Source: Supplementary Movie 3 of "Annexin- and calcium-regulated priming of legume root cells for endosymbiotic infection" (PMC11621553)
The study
The authors image living roots of the legume Medicago truncatula to study how plant cells prepare for infection by the nitrogen-fixing bacterium Sinorhizobium meliloti, following nuclear calcium and the cytoplasm in wild-type and symbiosis-mutant plants.

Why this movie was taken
The dmi3 mutant lacks a calcium/calmodulin-dependent kinase and is impaired in root hair infection. Here DMI3 is put back only in the epidermis (pEXT:DMI3), and root hairs are filmed. Red is NR-GECO1, a nuclear calcium sensor that is brighter when calcium rises. Green is most likely MtAnn1-GFP, a cytosolic annexin fusion under its own promoter; the caption does not name it. Fluorescence is overlaid on bright field in a single confocal view. Roots were probably inoculated with S. meliloti, but the caption does not state this or the day. The methods give 5 s between frames for calcium series (10-15 min); no clock or scale bar is visible.

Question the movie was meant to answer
How does the nuclear calcium signal behave over time in root hairs of this line?

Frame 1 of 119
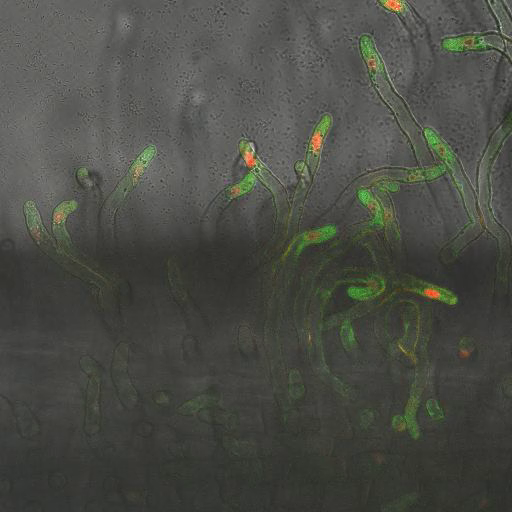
Each root hair here is a single epidermal cell, a tube through which rhizobia can enter the root. In legumes generally, Nod factor perception at the hair surface makes channels and pumps of the nuclear envelope release and recapture calcium, producing repeated nuclear spikes. DMI3 decodes these spikes, and with its partner IPD3/CYCLOPS switches on infection genes. Because DMI3 acts downstream, dmi3 hairs can still spike; the movie asks what the nuclear signal does over time when the decoder is restored only in the epidermis.

The hairs are alive and polarized: cytoplasm carrying the probable MtAnn1-GFP fills the tips, while the shanks are dim, as expected where a large vacuole presses cytoplasm into a thin layer. Nuclei sit a short way behind many tips, the position typical of growing or symbiotically responding hairs. Several hairs bend or hook, which could be Nod factor-induced deformation, although no infection thread can be identified.

NR-GECO1 is bright in about four nuclei and dim in most others, including close neighbours. That would fit cells spiking out of phase, each with its own nuclear oscillator, but unequal sensor expression or focal depth could look the same. Only repeated rises and falls within one nucleus will settle it.

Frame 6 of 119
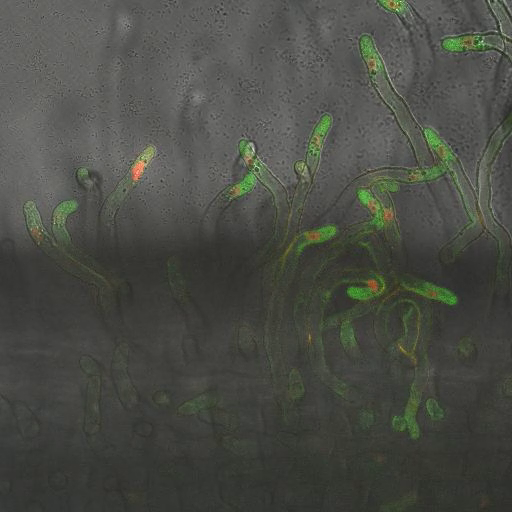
Single nuclei are firing separate calcium spikes: over about 25 s (if frames are 5 s apart), the four nuclei bright at the start all fall back to baseline, and others take over. The nucleus of a neighbouring hair and one in an upper hair light up as the first group fades. After a brief lull, a nucleus in the crowded cluster and the one in the hooked hair there rise, then that of an isolated hair. Brightness changes in place, so unequal sensor expression or focus cannot explain the earlier differences; these cells are out of phase.

Most rises fit within one frame, while decay often needs a second. That slight asymmetry fits known machinery: CNGC15 channels release calcium quickly from the nuclear envelope, with DMI1 setting the pace (PMC11839481), and the MCA8 pump recaptures it (PMC9060481). At some peaks the tip cytoplasm also gains NR-GECO1 signal, perhaps from sensor outside the nucleus or from nuclear glare. No nucleus has yet clearly spiked twice, so periodicity remains open.

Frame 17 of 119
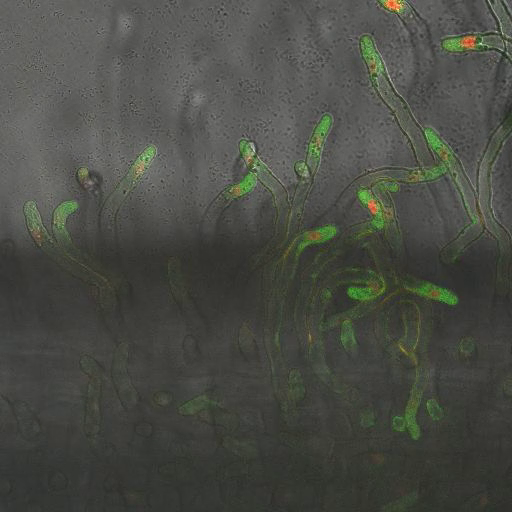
Individual nuclei are now spiking repeatedly, which settles the question left open earlier. The upright hair, bright at frame 1, fires again at 7 and 14, the two uppermost hairs at 8 and 17, the hooked hair in the cluster at 11 after a weaker rise at 5, and the isolated hair at 15 after 6. At 5 s per frame most of these intervals are about 30 to 45 s, short beside the 50 to 100 s typical of M. truncatula (PMC6539980), but two or three peaks cannot show regularity.

Repetition fits release from the nuclear envelope, pumped recapture and a recovery period before channels reopen. Each cell probably keeps its own clock. Five hair nuclei, including the upright and outermost hairs, fire together at frame 7, yet a cluster nucleus from that group returns only at 16, two frames after those two. Two hairs that cross beside the upright one peaked a frame apart at the start, and now peak at 10 and 13. The uppermost pair's shared peaks could be chance or a common phase.

The probable MtAnn1-GFP stays tip-rich throughout, so spiking brings no visible cytoplasmic rearrangement here.

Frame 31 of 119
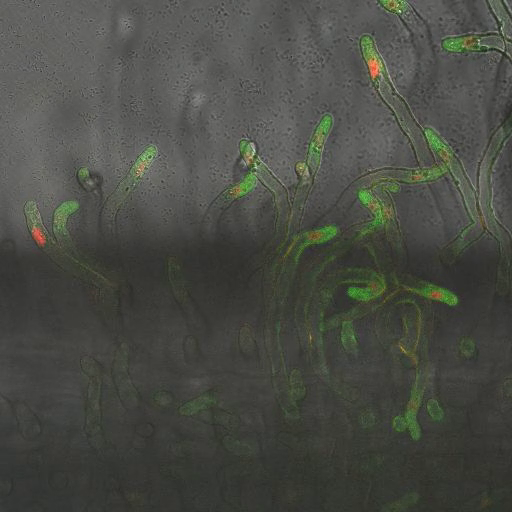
Some nuclei now look fairly regular, while others keep quite different periods. The isolated hair, seen at its peak at frames 6 and 15, peaks again at 24, and one of the uppermost hairs, seen at 8 and 17, peaks at 26: nine frames each, about 45 s if frames are 5 s apart. The outermost hair lengthens from seven frames to eight and then nine (7, 14, 22, 31). The hooked cluster hair takes nine frames (11 to 20) with a small rise between, then seven. The long hair waited fourteen (9 to 23), and the cluster nucleus that fired at 5 does so again only at 23.

The uppermost pair has come apart: one peaks at 26 and the other at 28. That weakens the common-phase idea and favours a separate clock in each nucleus. Three neighbouring hairs, the upright one and both crossing hairs, peak together at 22, but so does the distant outermost hair, so chance overlap is enough.

Peaks drop to near baseline within one or two frames, which suggests efficient calcium recapture. Such unequal periods probably reflect different channel and store recovery in each cell. The probable MtAnn1-GFP remains tip-rich.

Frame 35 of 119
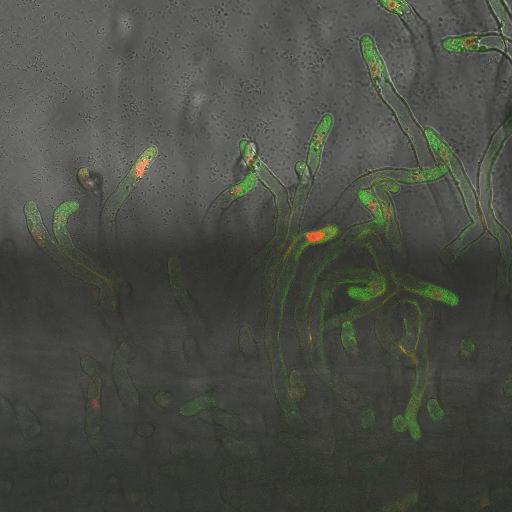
Spiking continues through most of the hairs, with the active nuclei changing almost every frame. The two crossing hairs, which fired together at frame 22, have parted: the lower one spikes at 33 while the upper stays at baseline through 35, thirteen frames after its last spike. Such different recovery in touching hairs favours independent clocks. Two other hairs, which overlap behind the cluster beside the long hair's shank, fire in turn at 32 and 33, although 5 s sampling is too coarse to say whether one influences the other.

The upright hair also brightens at 33, and a cluster nucleus and one of the uppermost hairs at 34. By 35 they have dimmed, while the isolated hair and the one at the edge of the central cluster fire. A fainter nucleus close to the root surface also lights up at 34 and persists at 35, so spiking extends to cells there.

Spike shape varies: the lower overlapping hair rises and returns to baseline within two frames, while the long hair fades over two. Recapture speed probably differs, but a sparsely sampled peak could mislead. Tip cytoplasm again brightens with the strongest spikes, while the hairs keep their shape.

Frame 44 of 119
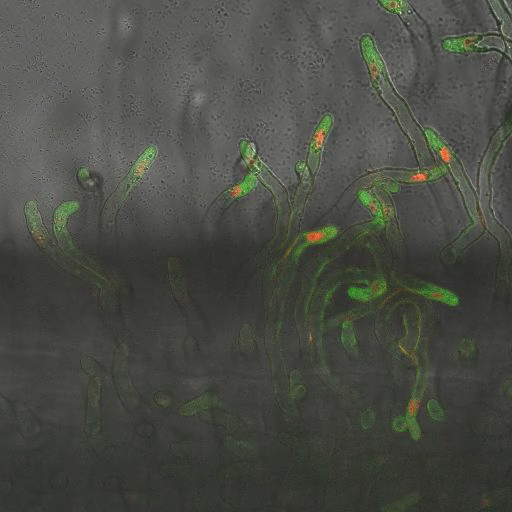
The nuclei keep oscillating, and cycles within single cells are irregular. The hair at the edge of the central cluster is bright at frames 35 and 43, and the outermost hair at 31 and 40, while a hair near the root surface fires at 38 and again at 44, about 30 s if frames are 5 s apart. The isolated hair, which kept nine-frame spacing until 24, took eleven to 35 and is still at baseline by 44. Such jitter would fit store refilling and channel recovery that vary between cycles.

The upper crossing hair is still silent, 22 frames after its last spike, while its lower partner fires at 43, ten frames after 33. An oscillator can evidently pause in one hair while it runs steadily in the hair touching it.

Around 38 almost every hair nucleus is at rest, then at 43 to 44 several fire almost together. The two overlapping hairs behind the cluster, a frame apart at 32 and 33, are now bright at once. Drifting independent clocks would produce such overlaps; coupling would need them to stay aligned in later cycles. Hair shape and the tip-rich probable MtAnn1-GFP do not visibly change.

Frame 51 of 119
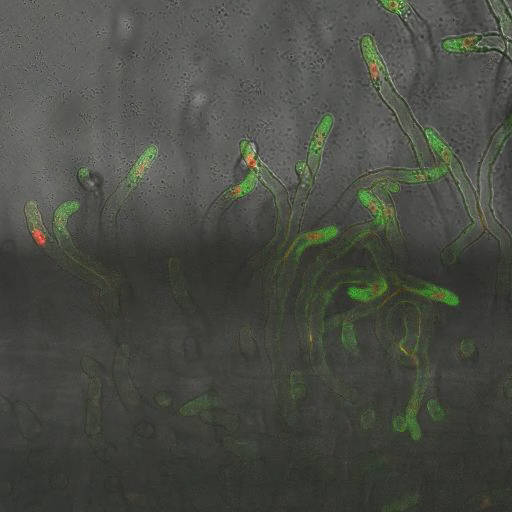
The hairs that spiked together around frame 44 have come apart, which favours a separate clock in each nucleus. The hair at the edge of the central cluster is high again at frames 49 and 50, only about 30 s after its last spike at 5 s per frame, while the two overlapping hairs behind the cluster show no new spike by 51. Between these times other cells fire in turn: two in the central cluster at 45, another there at 46, and the isolated hair at 47.

The upper crossing hair spikes strongly at 50, the first time since 22, so its nucleus rested for about 140 s without losing the ability to fire. Its lower partner spiked twice in that gap. Shorter cycles differ too: the isolated hair took twelve frames since 35, and the outermost hair eleven, firing at 40 and 51. Envelope stores or channels probably recover at a different pace in each nucleus. The uppermost pair, out of step earlier, is bright together at 49, as drifting clocks would allow.

Most peaks still collapse within a frame or two, so calcium recapture shows no sign of tiring.

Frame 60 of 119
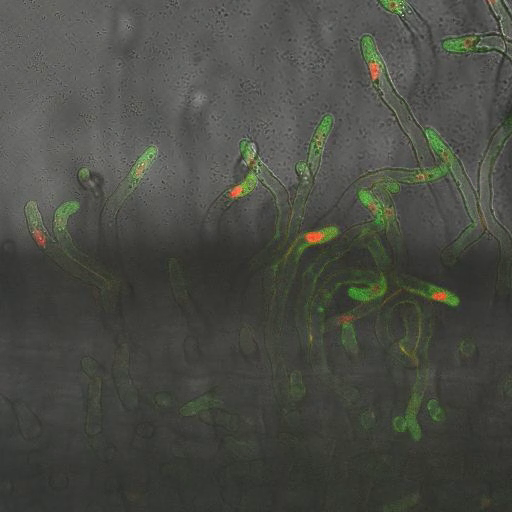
Each nucleus still recovers at its own pace, and some can fire again much sooner than others. After almost every nucleus rests at frame 54, four hairs in and around the central cluster spike together at 55 and are back near baseline by 57. Only one of them, the outward-pointing hair low in the cluster, is bright again at 60. That is about 25 s at 5 s per frame, among the shortest intervals so far. Linked oscillators would be expected to repeat as a group, so this again favours chance overlap, although a brief shared stimulus at 55 cannot be excluded.

Cycle length also drifts within a cell: the outermost hair returns after eight frames (51 to 59) rather than eleven, and the isolated hair after nine (47 to 56) rather than twelve. This probably reflects variable store refilling or channel recovery. The outermost and long hairs stay raised across 59 and 60, so recapture is not equally abrupt everywhere. The probable MtAnn1-GFP distribution is unchanged.

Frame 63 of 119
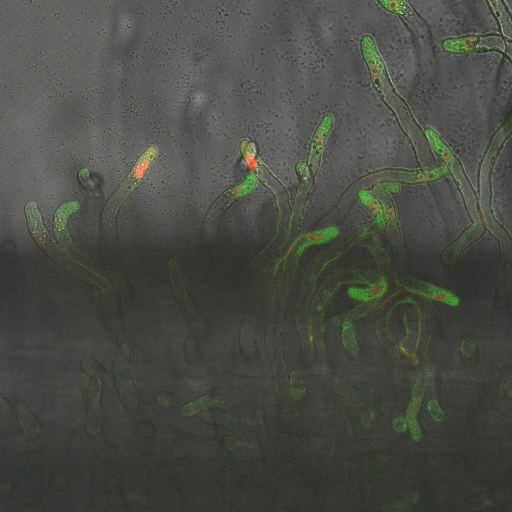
The nuclei keep firing in turn, and the two crossing hairs show again that neighbours keep separate clocks. They were bright together at frame 22, but now the lower one is high at 60 and 61 and has recovered by 62, before the upper one fires at 63. Lasting coupling should have held them in step.

As the frame 60 group fades, three other hairs in and beside the central cluster spike at 61 and are almost back to baseline at 62, when nearly every nucleus rests. One of them is the lower of the two overlapping hairs, last bright at 44 together with its partner; the partner fired at 55 instead. Recapture there takes about one frame (5 s if the interval holds), while the lower crossing hair stays high for two. The isolated hair fires again at 63, seven frames after its last spike began at 56, against nine to twelve before, so its recovery time varies widely from cycle to cycle.

At that peak its tip cytoplasm also gains NR-GECO1 signal, and more than nuclear glare alone would easily explain, so some sensor is probably cytosolic and calcium may rise there too.

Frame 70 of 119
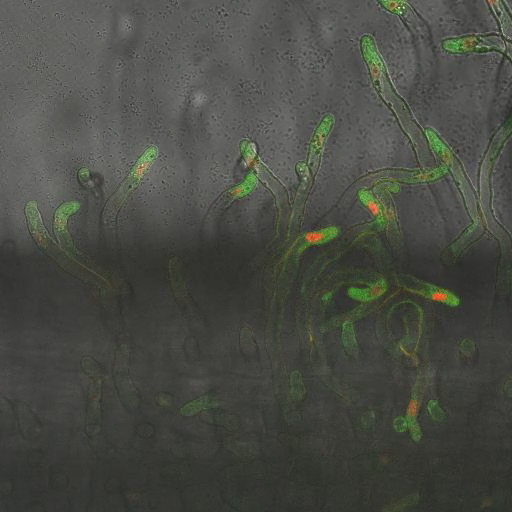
Each nucleus still releases and recaptures calcium on its own schedule, and the activity passes between hairs without a clear direction. The upright hair spikes at full strength at frame 68 after 24 silent frames, about 120 s at 5 s per frame, so another nucleus has paused and restarted while its neighbours kept firing. As the isolated hair and the upper crossing hair decay, one of the uppermost pair is high at frames 64 and 65. The long and outermost hairs follow at 66 to 67, and the other of the uppermost pair only at 68. That pair was together at 49, so its drift again fits separate clocks.

Some clocks are locally steady: the outermost hair repeats its eight-frame interval (51, 59, 67), and the isolated hair stays fast (56, 63, 69). The isolated hair's latest sampled peak is slightly weaker than at 63, perhaps because its stores were incompletely refilled, although 5 s sampling could miss the maximum. A hair near the root surface fires at 65 and again at 70.

Four hairs in and beside the central cluster fire across 69 and 70, but staggered: one is already down as another rises. Chance overlap suffices, though weak local influence is not excluded. The probable MtAnn1-GFP stays tip-rich.

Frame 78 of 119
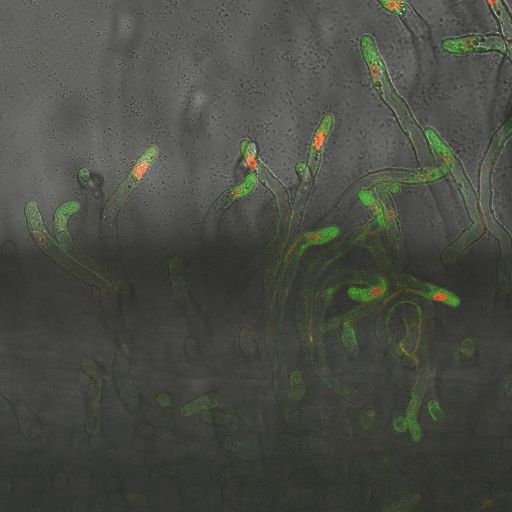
The hairs that fired together at frame 70 return separately, so each nucleus again appears to set its own recovery time. Of the three nuclei then brightest in and beside the central cluster, one spikes again at 75, about 25 s later at 5 s per frame. The outward-pointing hair low in the cluster is raised at 77 and 78, and the third stays at baseline in every frame through 78. A group driven by one shared stimulus would be expected to return more closely.

The upper crossing hair fires at 71 and again by 77, with its lower partner in between at 72. The isolated hair takes nine frames this time (69 to 78) after cycles of seven and six, and its nucleus is strongly bright again. The weaker peak at 69 was therefore no lasting run-down, and its calcium store probably refilled more fully over the longer interval.

At 71 a nucleus close to the root surface flashes and fades by 73. It is the one that fired at 34, so this cell repeats too, but only after 37 frames, about 185 s, far more slowly than the hairs around it. The probable MtAnn1-GFP stays tip-rich.

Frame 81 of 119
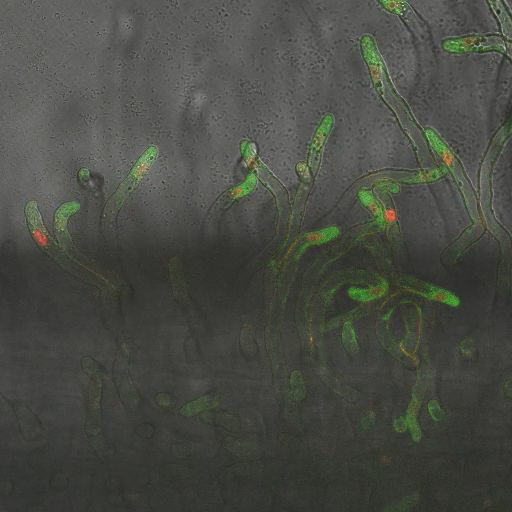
Calcium recapture keeps pace with release. The nuclei raised at frame 78, including those of the isolated hair and the upper crossing hair, are nearly at baseline by 79, so most of each fall takes about 5 s at the assumed frame interval. In the isolated hair the tip cytoplasm loses NR-GECO1 signal along with the nucleus, which again suggests some sensor reports a cytosolic rise.

Other cells then take over. The long hair's nucleus spikes at 79 and has mostly fallen by 80, when the lower crossing hair peaks, eight frames after 72 and two after its upper partner was last high. Their lag keeps changing, as separate clocks would allow. At 81 the outermost hair fires and the upper of the two overlapping hairs behind the cluster brightens partly.

One central-cluster nucleus is high through both 80 and 81, its first strong spike since 23. It stayed visible near baseline for about 57 frames, or 285 s at 5 s per frame, while the hair pressed against it kept spiking, so calcium machinery here can stay silent for minutes and still fire fully. The spike lasts longer than those of the long and lower crossing hairs, perhaps because its channels close later, though two samples cannot show this. The tip-rich probable MtAnn1-GFP does not visibly redistribute.

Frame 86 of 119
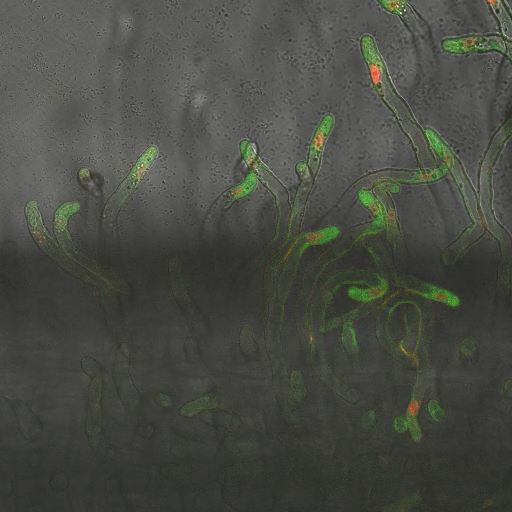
Calcium release now passes through the central cluster one nucleus at a time, but it follows no consistent path. As the nucleus that was high at frames 80 and 81 recovers, the hair pressed against it fires at 82, and the hair at the cluster's edge follows at 83 and 84. Two lower hairs then spike together at 84, including the outward-pointing one last raised at 78. One of the distant uppermost hairs also peaks at 84, so a relay between touching cells is unnecessary, and separate clocks remain the simpler reading.

Activity then moves outward: an upright hair beside the cluster peaks at 85 and is fading by 86, when a long hair and a nucleus near the root surface fire. The crossing hairs stay at rest throughout. The hair behind the cluster, which I said was beginning to brighten at 81, is already down by 82, so that was a brief or weak spike. The probable MtAnn1-GFP distribution is unchanged.

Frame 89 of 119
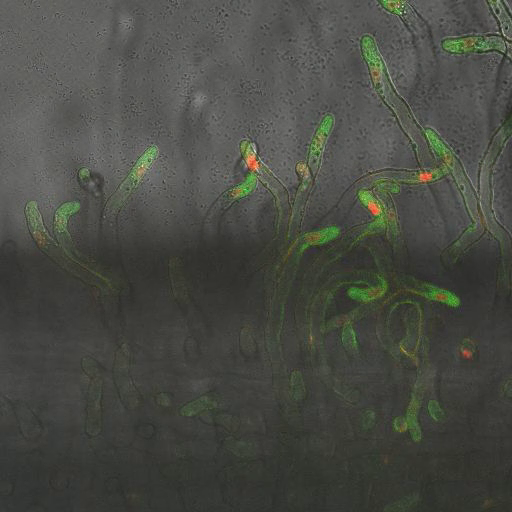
Spike length, as well as spacing, now varies within a single cell. The long hair's nucleus was high for only one frame at 79, but now stays high through 86 and 87 and falls by 88, so a longer spike is not a fixed property of one cell. Its channels may close later, or its pumps work against a larger release, in some cycles, though 5 s sampling blurs this.

The isolated hair repeats its nine-frame interval (78 to 87), while the outermost hair shortens to six (81 to 87), and the hooked hair beside it rises at 87 too but recovers sooner. The outward-pointing hair fires at 88, only four frames after 84, the shortest return noted so far. Stores and channels can evidently recover within about 20 s.

At 89 the upper crossing hair, two hairs in and behind the cluster, and a nucleus near the root surface are bright together. Such scattered cells fit overlapping separate clocks, but their next spikes must test that. The probable MtAnn1-GFP stays tip-rich.

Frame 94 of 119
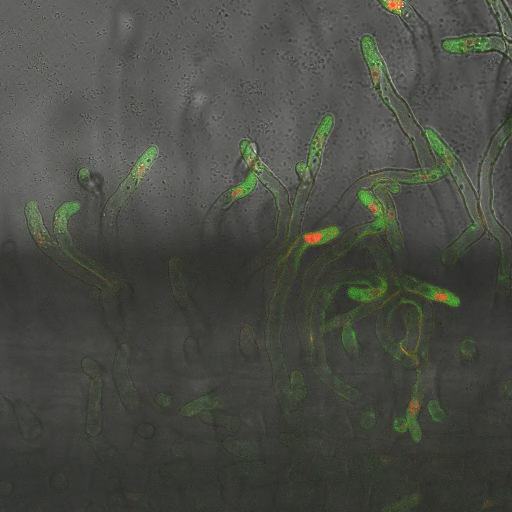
Recovery, rather than a shared trigger, still seems to set when each nucleus fires. The four nuclei bright at frame 89 already differ as they fall: the two in and behind the central cluster drop sharply by 90, while the upper crossing hair and the nucleus near the root surface take until 91. By 94 only the cluster hair may be rising again.

The outward-pointing hair low in the cluster is high again at 94, six frames after 88. Its neighbour, probably its partner at 84, fires earlier, at 91, so that pairing did not hold. The lower crossing hair follows its upper partner by about three frames, staying high at 92 and 93, while the uppermost pair fires two frames apart, at 92 and 94.

The hair at the cluster's edge brightens partly at 93 and fully at 94, a slower rise than most. Calcium release there may build up more gradually, though sampling at about 5 s could also split a fast rise. The probable MtAnn1-GFP stays tip-rich.

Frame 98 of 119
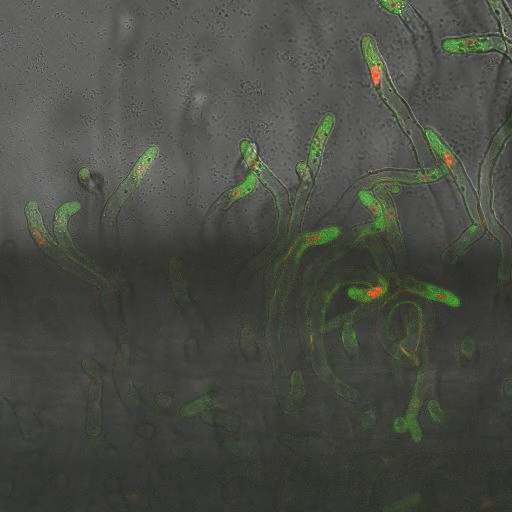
Each nucleus is again resetting at its own pace, and a brief lull separates one set of spikes from the next. The hair at the cluster's edge, which rose slowly, recaptures most of its calcium by frame 95. The possible rise in the cluster hair proves to be a small spike, still up at 95 and gone by 96, when nearly every nucleus is at rest.

New cells then fire. The outermost hair peaks at 97, ten frames after 87, and has largely recovered by 98. The long hair is partly raised at 97 and full at 98, so gradual build-up is not confined to the cluster's edge; channel opening probably accelerates there as calcium accumulates, although 5 s sampling is coarse.

At 98 the upper of the two overlapping hairs behind the cluster fires, as does the outward-pointing hair's neighbour, while both crossing hairs stay at rest. That neighbour probably kept seven-frame spacing (84, 91, 98), whereas the outward-pointing hair took four then six and is now at rest. Such different rhythms in adjacent cells favour separate clocks. The probable MtAnn1-GFP stays tip-rich.

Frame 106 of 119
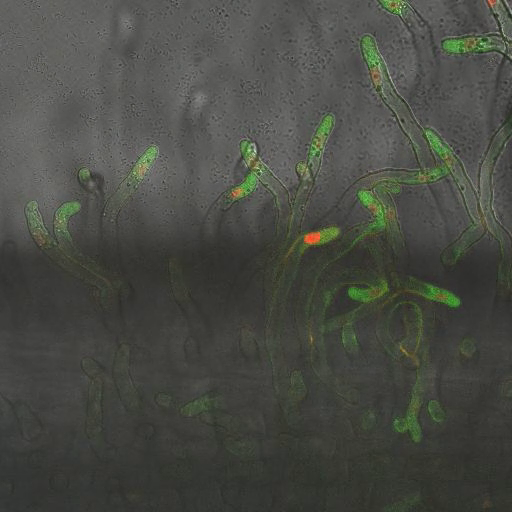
Calcium release is now sparse and sequential: mostly one or two nuclei fire at a time while the rest recover. The three brightest nuclei at frame 98 have largely fallen by 99, and the long hair and the upper overlapping hair then stay at rest through 106. The upper crossing hair and the upright hair fire at 99 to 100, while the lower crossing hair waits until 105. The isolated hair fires at 100 to 101, fourteen frames after 87, its longest recovery so far.

The uppermost pair, two frames apart at 92 and 94, fires together at 102, as drifting clocks would allow. The outward-pointing hair returns at 103, nine frames after 94, while its neighbour rises only weakly, five after 98. This early, small rise breaks its seven-frame rhythm, perhaps because its stores were only partly refilled.

At 106 the hair at the cluster's edge spikes strongly from near baseline one frame earlier, and NR-GECO1 signal also rises throughout its tip, again suggesting a cytosolic rise. Hair shape does not visibly change.

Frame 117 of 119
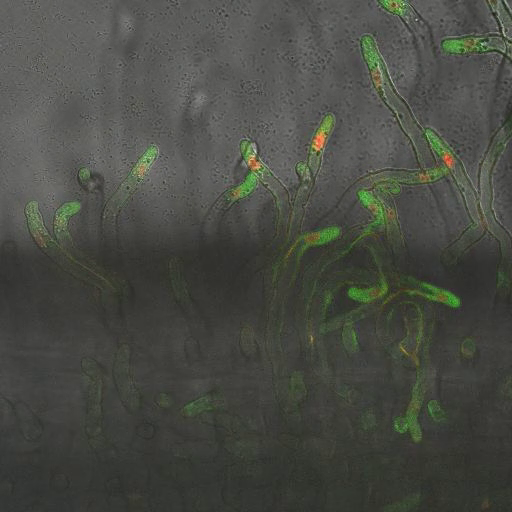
Calcium spiking is still robust near the end of the movie, with no general sign that stores, channels or pumps are running down. The hair at the cluster's edge is back to baseline by frame 108 as a central-cluster nucleus fires, only four frames after its spike at 104. That nucleus rises again across 114 and 115, about 30 s later at 5 s per frame.

At 110 the uppermost pair, the long hair and the upper crossing hair are bright together. The uppermost pair also fired together at 102, after its lag had shrunk from four frames at 64 to 68. Similar periods could do this by drift, but weak coupling is not excluded. The wider group does not hold: the upper crossing hair returns at 117 only at about half strength, and the others are at rest. The upper overlapping hair behind the cluster fires at 111 and, strongly, at 117.

The isolated and lower crossing hairs fire at 113 with the outward-pointing hair, whose neighbour rises weakly at 114. At 117 the upright hair's tip cytoplasm gains NR-GECO1 signal with its nucleus, again suggesting a cytosolic rise. The probable MtAnn1-GFP remains tip-rich.

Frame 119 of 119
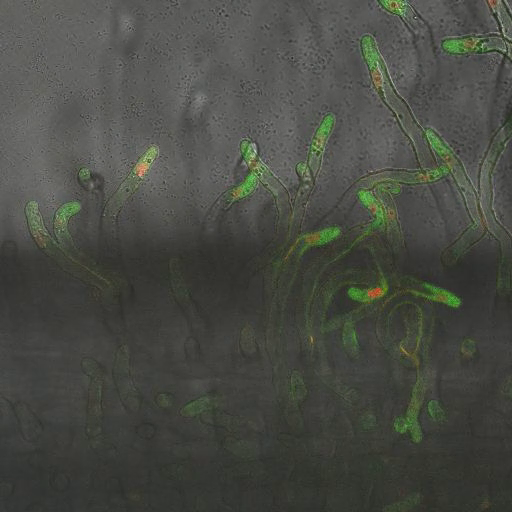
Calcium is still being released and recaptured, cell by cell, as the movie ends. The upright hair and the upper overlapping hair, high at frame 117, have mostly recovered by 118, when the lower overlapping hair fires, its first spike since 89, about 145 s earlier at 5 s per frame. Its upper partner fired four times in between, so these touching hairs run at very different rates. A short hair beside the upright one also brightens weakly at 118, and a further hair, only just in view beyond the uppermost pair, spikes strongly. The uppermost pair itself stays at rest, nine frames after 110, so its alignment is not tested again. At 119 the isolated hair is rising, seven frames after 112, its tip signal rising too, and the outward-pointing hair's neighbour fires clearly.

Over about 10 min at 5 s per frame, these hairs sustain repeated, irregular and largely unsynchronised nuclear spiking without general run-down. Oscillation itself does not show that DMI3 decodes it, since dmi3 hairs also spike in response to Nod factor (PMC5835324). Nor does this movie show infection or visible redistribution of the probable MtAnn1-GFP.

